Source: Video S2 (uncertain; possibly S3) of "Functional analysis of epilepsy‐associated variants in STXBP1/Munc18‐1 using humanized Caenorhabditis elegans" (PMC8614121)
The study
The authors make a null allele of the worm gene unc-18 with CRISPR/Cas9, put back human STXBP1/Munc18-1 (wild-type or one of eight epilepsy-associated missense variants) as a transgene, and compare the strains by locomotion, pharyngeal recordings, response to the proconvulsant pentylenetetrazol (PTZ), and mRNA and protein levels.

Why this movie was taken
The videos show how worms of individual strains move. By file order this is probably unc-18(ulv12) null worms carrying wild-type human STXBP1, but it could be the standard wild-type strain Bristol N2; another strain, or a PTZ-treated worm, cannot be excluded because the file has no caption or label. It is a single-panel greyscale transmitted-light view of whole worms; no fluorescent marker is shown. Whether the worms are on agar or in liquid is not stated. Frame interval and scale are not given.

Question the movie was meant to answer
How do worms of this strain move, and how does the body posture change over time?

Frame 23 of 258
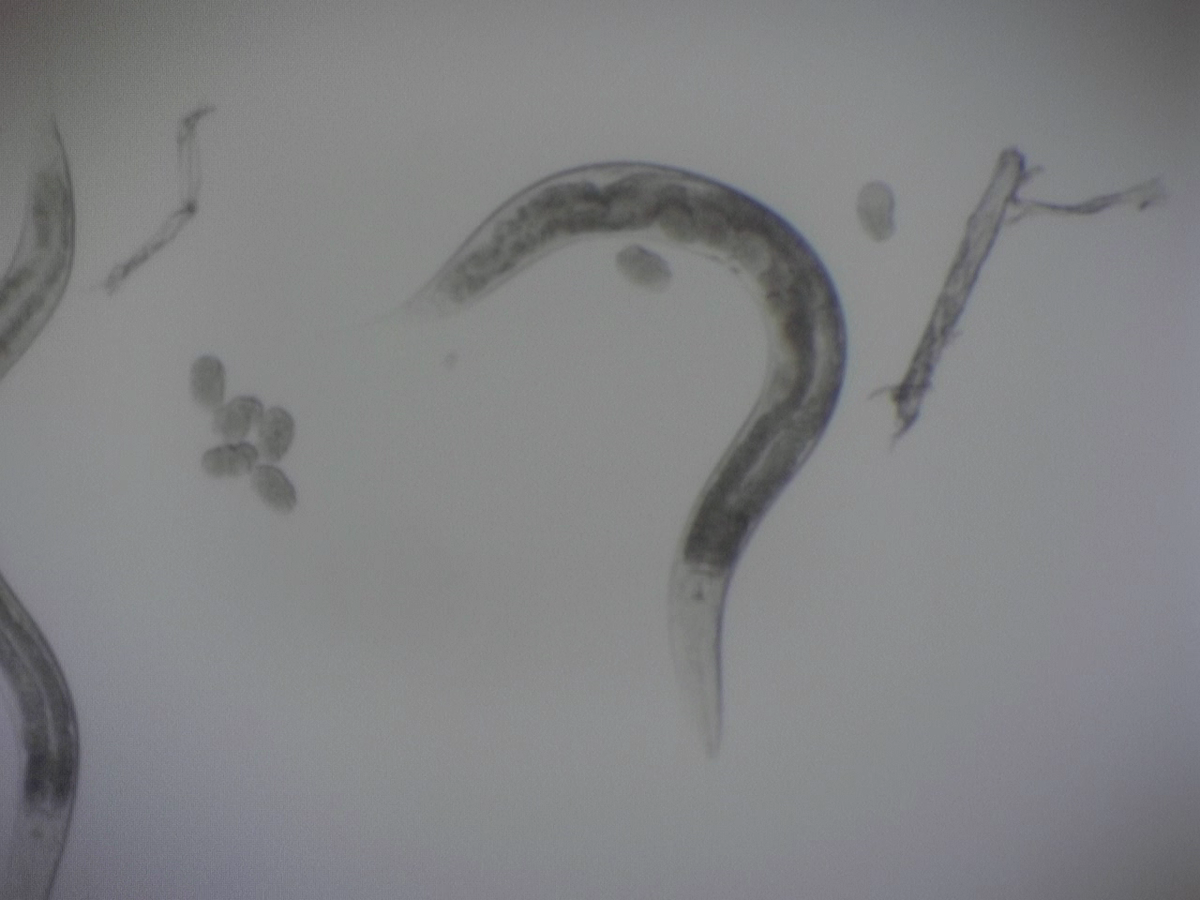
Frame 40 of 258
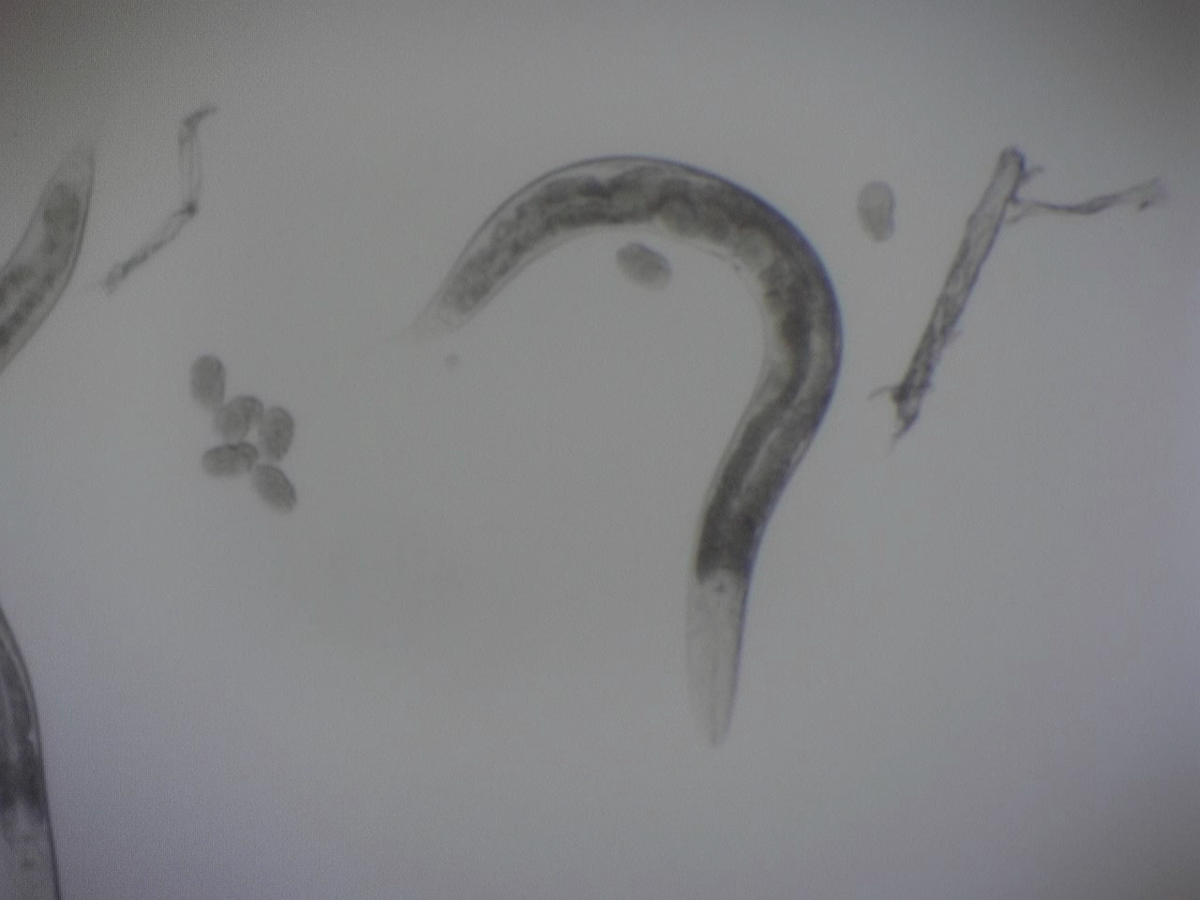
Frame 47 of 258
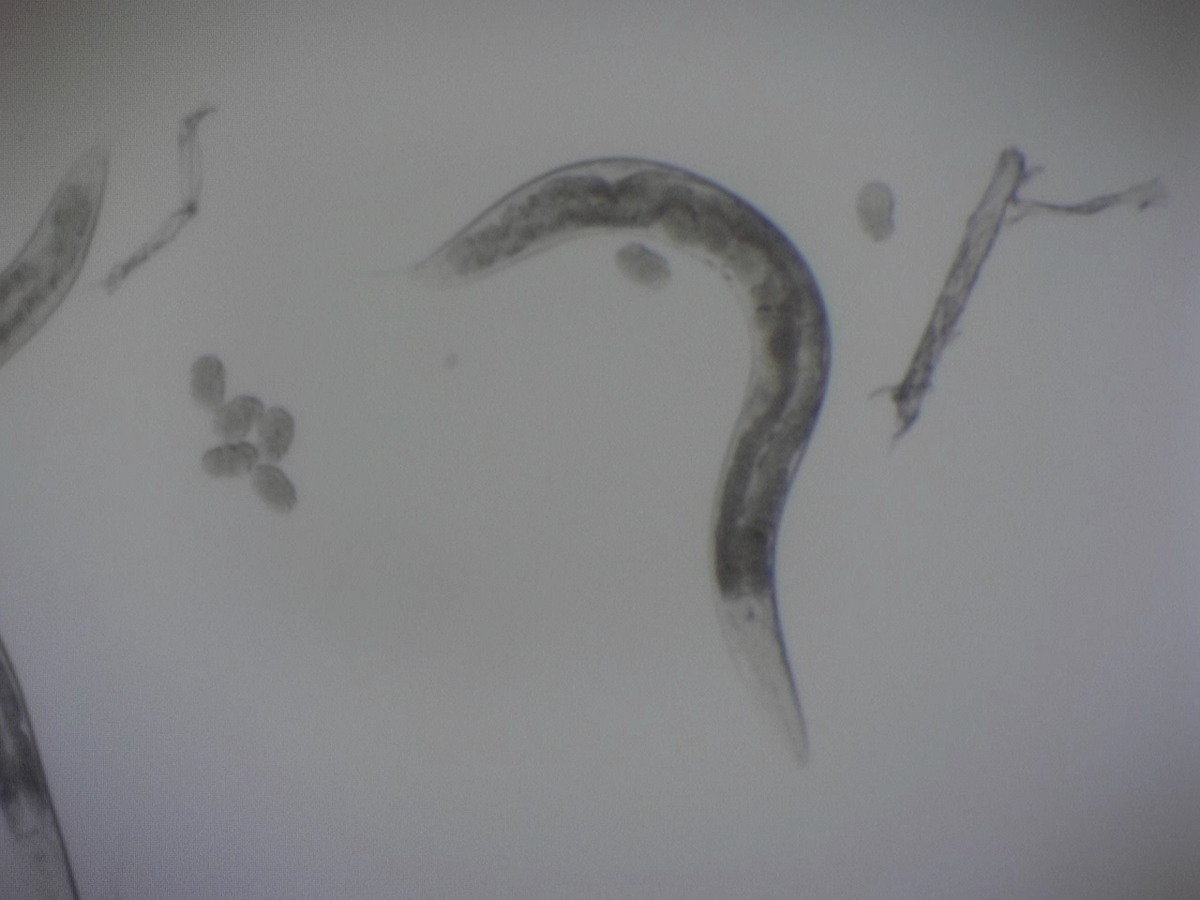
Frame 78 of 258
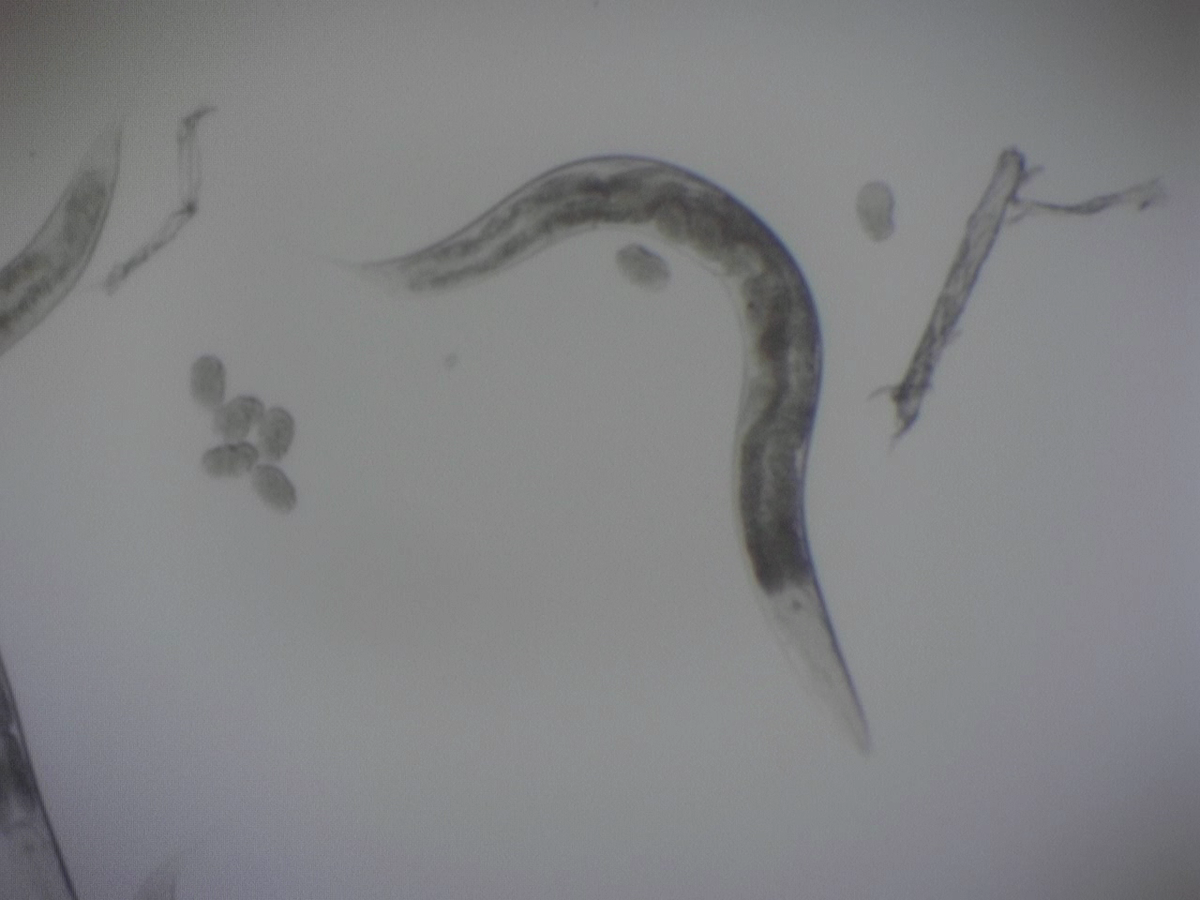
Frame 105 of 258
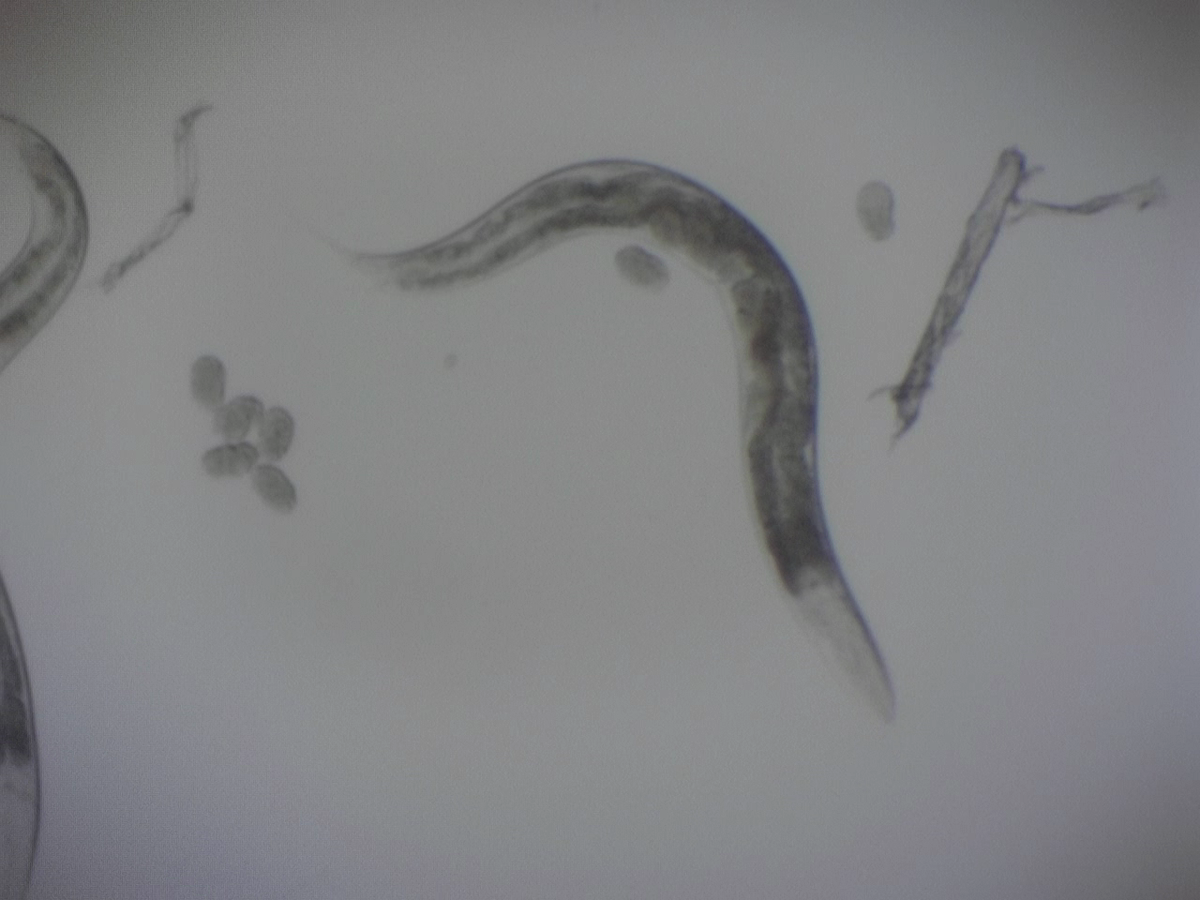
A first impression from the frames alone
Bends seem to travel further back when the head stroke is free of bobs. Seen: three ventral return strokes can be compared. In the return interrupted by bobs (23-40) the dorsal bend moved back only a little over half a body width. In the two smooth returns (about 123-148 and 205-226) it moved about one and a half to two body widths before fading. Inference: pulses of co-contraction may stiffen the neck or erase the curvature signal that stretch-coupled segments pass on, so bobbing could itself block wave propagation. Three strokes in one worm is very little evidence, and the first return also had a smaller starting bend.

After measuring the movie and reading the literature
No sign that head bobs block bends
In one convulsing worm, the rear edge of the neck bend moved back during all 12 head-bob cycles measured, so the first reader's idea that bobbing stops bends is not supported, although only three return strokes, unequal in size, could be compared.

The worm's rear half barely changes shape while head and neck make slow strokes. On these ride rapid head shortenings and extensions, which match the published definition of PTZ head-bobs. The film is probably one of the paper's PTZ videos; this is inferred. Everything below concerns one worm.

I traced the midline and mapped curvature and head length in all 258 frames. The bobs are real: 21, usually ten frames apart. The two smooth returns are free of them and the first return contains one, so the first reader described the strokes correctly.

The distances do not hold. In the bobbed return the dorsal bend moved back 0.2-0.3 body widths. Of two smooth returns, one, from 205, shifted further by its centre (0.4-0.6 against about 0.24). The other, from 123, did not clearly do so (0.08-0.26). The half-height edge favours both smooth returns, partly because the bend broadens as it fades; the rear edge favours the bobbed one. A shift above one width appears only when the peak jumps along a nearly flat profile. The bobbed return also started smaller, 0.35 against 0.41, and was left incomplete.

No matched strokes exist, so whether bobbing causes shorter travel cannot be tested properly. A narrower test can be run: does the bend stop when the head bobs? Measured from a landmark further back, the rear edge advanced in 12 of 12 bob cycles, and the centre in 10 of 12. It moved no more slowly near bobs than away from them, nor during shortening.

Several results go the other way or are weak. Measured from the front of the intestine, the edge is slower near bobs and seems to stall in shortening; that reference moves with each bob, and the effect vanishes with the rear landmark. Progress almost stopped between 74 and 108. From 160 to 203 the edge moved 1.2-1.4 widths but the centre hardly did, so this is mostly a bend growing. More bobs went with more edge advance across windows, but bob-free windows are the unwinding strokes, so I do not count it.

The likeliest reading is unmatched strokes plus a dissolving bend. Blocking is not supported; mild slowing, as a model of GABA mutants suggests, is not excluded. Muscle stiffness and stretch signals were not recorded. None of five other movies offers the comparison.

The passages and figures read count convulsions and bends only. A possible pause of bobs in two of three ventral returns remains a lead.

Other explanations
A. Starting amplitude and stroke completeness set the distance (about 50% as a contributor, not exclusive with the main reading). For: 0.35 against 0.41; first return reversed. Against: returns 2 and 3 start equal (0.41) yet differ. Test needed: strokes matched for amplitude; not possible with three.
B. Bobs slow, without blocking, propagation (about 15%). For: return 3 shift; near-zero progress in 74-108; stiffness model in PMC7986531. Against: 12 of 12 cycles advance and no near-bob slowing. These tests would miss a small effect.
C. Bobs erase the curvature signal for stretch coupling (about 3%). No neural or muscle signal is recorded, so untested. Against: neck curvature stays at about 0.2-0.3 through 40-120.
D. Reference artefact: head landmarks move with each bob and create a false stall, seen from the intestine start and absent from the posterior landmark. About 80% that it contributes to any within-bob impression.
E. A common convulsive state both adds bobs and weakens strokes (about 15%); untestable here.

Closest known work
Nearest opened: PMC6200019 (passages) defines the head-bob as extension and retraction of the anterior pharyngeal region along the body axis, with a paralysed posterior in PTZ. Same: the behaviour. Differs: no bend-propagation result in the passages read.
PMC7986531 (passages): GABA mutants shrink by muscle co-activation; a proprioceptive model has stiffness delaying the wave. Same mechanism idea; differs: touch and locomotion, not PTZ bobs; the delay is not detected here.
PMC11296113 (passages): counts PTZ bobs in GABA-A variants; no propagation result in the passages read.
PMC8560089 and PMC6173582: abstract openings only, not opened.
Left as new: nothing established.

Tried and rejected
Intestine-start coordinates: near-bob slowing and stall in shortening, rejected after the posterior-landmark check and time shifts. Peak position at 222-226: rejected, flat profile. The 160-203 edge advance as proof of propagation: withdrawn as mostly bend growth. Positive bob-edge correlation as evidence: not used, confounded. In s001 the midline ran into a tail-side shadow and s002 has tracking spikes, so neither was used for propagation. Repeated frames (about every 5) do not match the roughly 10-frame bob period.

